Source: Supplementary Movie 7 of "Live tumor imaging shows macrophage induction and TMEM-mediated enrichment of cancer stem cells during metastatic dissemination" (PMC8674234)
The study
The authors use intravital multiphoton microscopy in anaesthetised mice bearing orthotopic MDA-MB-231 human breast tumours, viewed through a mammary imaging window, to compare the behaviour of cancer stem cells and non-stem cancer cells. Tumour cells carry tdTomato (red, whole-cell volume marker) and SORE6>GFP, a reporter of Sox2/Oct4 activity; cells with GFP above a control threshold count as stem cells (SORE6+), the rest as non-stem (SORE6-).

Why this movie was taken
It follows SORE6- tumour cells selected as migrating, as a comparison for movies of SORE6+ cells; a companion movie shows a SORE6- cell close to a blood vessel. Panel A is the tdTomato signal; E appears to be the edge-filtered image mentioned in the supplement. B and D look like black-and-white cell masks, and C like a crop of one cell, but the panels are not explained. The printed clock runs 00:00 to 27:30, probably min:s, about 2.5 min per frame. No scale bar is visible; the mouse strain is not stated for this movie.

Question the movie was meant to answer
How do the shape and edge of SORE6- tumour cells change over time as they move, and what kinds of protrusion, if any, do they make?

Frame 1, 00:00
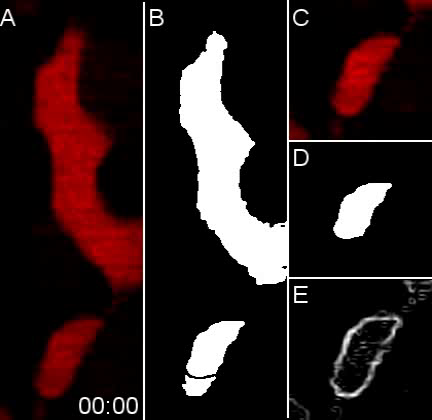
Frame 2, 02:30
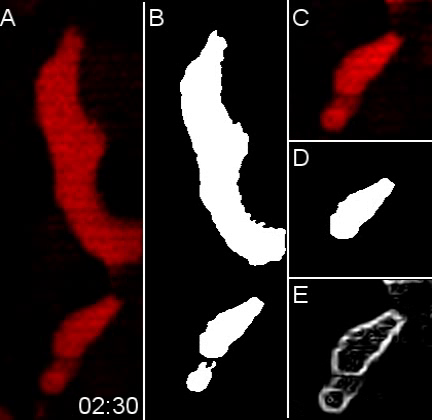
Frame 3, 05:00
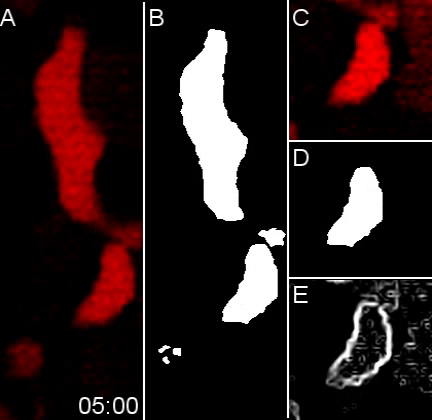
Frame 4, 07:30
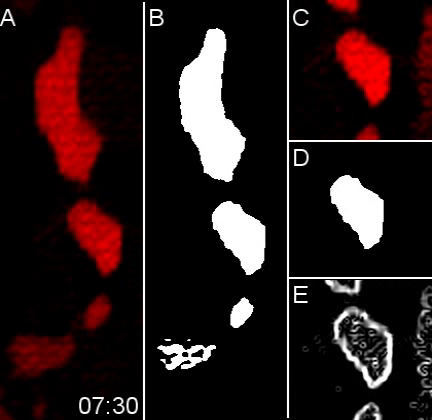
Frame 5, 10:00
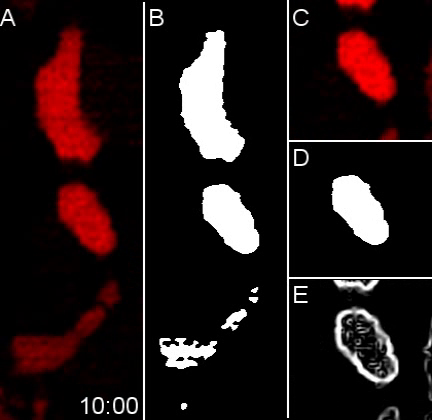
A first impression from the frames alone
The neighbour shortens progressively toward one fixed point, as if passing out of view through an exit. Seen: the neighbour's far end stays put until 15:00 while its near end withdraws in most intervals, and the follower fills the vacated space. By 17:30 the neighbour cannot be told apart. Established: a cell retracting in place should usually thicken or round up to conserve volume. Inference: no matching swelling is obvious, so material may be leaving the plane at a fixed place, for example by turning deeper along a fibre, entering a gap or crossing a vessel wall. Vessels are unlabelled, so intravasation is only one option.

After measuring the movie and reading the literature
A cancer cell drains away through one spot
In one recording from a living mouse tumour, one long cancer cell (or a few in line) disappears from its rear forward while its front stays nearly still and does not widen, which suggests, without proving, that it slid above or below the imaged slice as the next cell took over its space.

The test that would settle this, looking at neighbouring depths, cannot be run: the authors recorded stacks every 5 µm but no other planes of this field are published with the movies. What follows is therefore one event, in one cell, in one recording.

A file of cancer cells without the stem-cell reporter moves through a mouse tumour. The first reader saw the front cell shorten toward a fixed point while the next cell filled its place. That is real. Movie 2 shows the same recording uncropped, with collagen signal. The far end stays within about 1.2 µm for 15 minutes while the rear advances about 35 µm. By 12:30 the cell has lost 77% of its area and 75% of its summed signal, with no widening ahead of the rear. Its brightening, about 20%, matches that of a nearby reference cell. The collagen pattern stays registered within 2 pixels. The follower's signal grew far too little to have absorbed this loss.

The likeliest account, about 60%, is that the cell slid along a path leaving the imaged slice near its far end. Its tip is dimmer than its body throughout, as a tilted end would be. The movement out of plane, its direction and whatever forms the exit are inferred.

Several measurements pull the other way. The next cell reached the same spot and did not leave (0 of 1); it stayed for about 10 minutes with its area kept. The reference cell's brightening and changing pattern allow a small local depth shift. Collagen signal is barely raised at the tip and not beyond it, although strands at a similar angle lie about 5 µm away. After 15:00 the summed signal of the top body is high enough that the last remnant may have merged with the follower. Thickening in depth cannot be excluded.

The follower lies almost wholly within the front cell's earlier outline (99-100%, against 74-88% after sideways shifts), but it is smaller, so a shared channel is only suggested. A patch beyond the tip at 27:30 is one time point. Vessel entry is unlikely: the supplement places these cells away from the vessel.

Fig. 2a and Fig. S4a show the event but mark only the follower. Fast, collagen-linked streaming in this tumour line is already published (PMC4227649). What is left is the description of one cell emptying toward one spot: a new case of a known kind, of modest interest.

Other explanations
1. Local tissue tilt or z-shift: about 15%. For: right-hand cell brightens about 20% and its correlation varies. Against: ordered rear-to-front loss, SHG stable in xy, follower stays bright in the same place.
2. Contraction or swelling hidden in z: about 15%. Against: no widening, and brightening no greater than the reference cell's. Not excludable without z.
3. Part of the neighbour merging with the follower: about 7% as the main account, but plausible for the last step. The top body's summed red at 25:00 (838k) is 98% of neighbour remnant plus follower at 15:00 (857k), and its area exceeds the follower's watershed area at 15:00 (3,907-4,227 against 3,156 px²). Brightness drift and 24-32% clipped pixels confound this. It cannot explain the loss up to 12:30.
4. Intravasation: about 2%. Supplement says away from the blood vessel; no vessel channel is displayed.
5. Death, fragmentation, bleaching: about 1%. No debris, no general dimming.

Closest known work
Nearest, PMC4227649 (opened, selected passages): MDA-MB-231 tumours imaged in vivo; fast cells move singly or in streams at 22-250 µm/h with direction linked to collagen, no protrusions. Same tumour line and behaviour; the rear's speed here (about 140 µm/h) is inside that range. Left as new: only the description of one cell emptying toward one spot in a single section.
PMC8234170 (opened, selected passages): elongated streaming cells on thin collagen fibres; no exit found in those passages.
PMC9110550 (opened, selected passages): fibrosarcoma cells in preformed collagen tracks adapt shape to the track; in vitro.
PMC3908591 (multicellular streaming; cited in peer review): not available to read.
Searches found no paper on this specific event.

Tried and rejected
- Crop artefact: rejected, uncropped Movie 2 agrees.
- Bleaching, clipping: rejected for the neighbour (≤2.2% clipped pixels; references do not fade).
- Follower as a second draining cell: rejected, 3,711-4,145 px² at 20:00-27:30.
- My earlier statement that merging is largely ruled out for 15:00-17:30: withdrawn, because summed red allows it.
- Late patch, footprint overlap and SHG angle as proof of exit, channel or guidance: rejected as proof.
- Row jitter as a test of z-jump: not decisive.

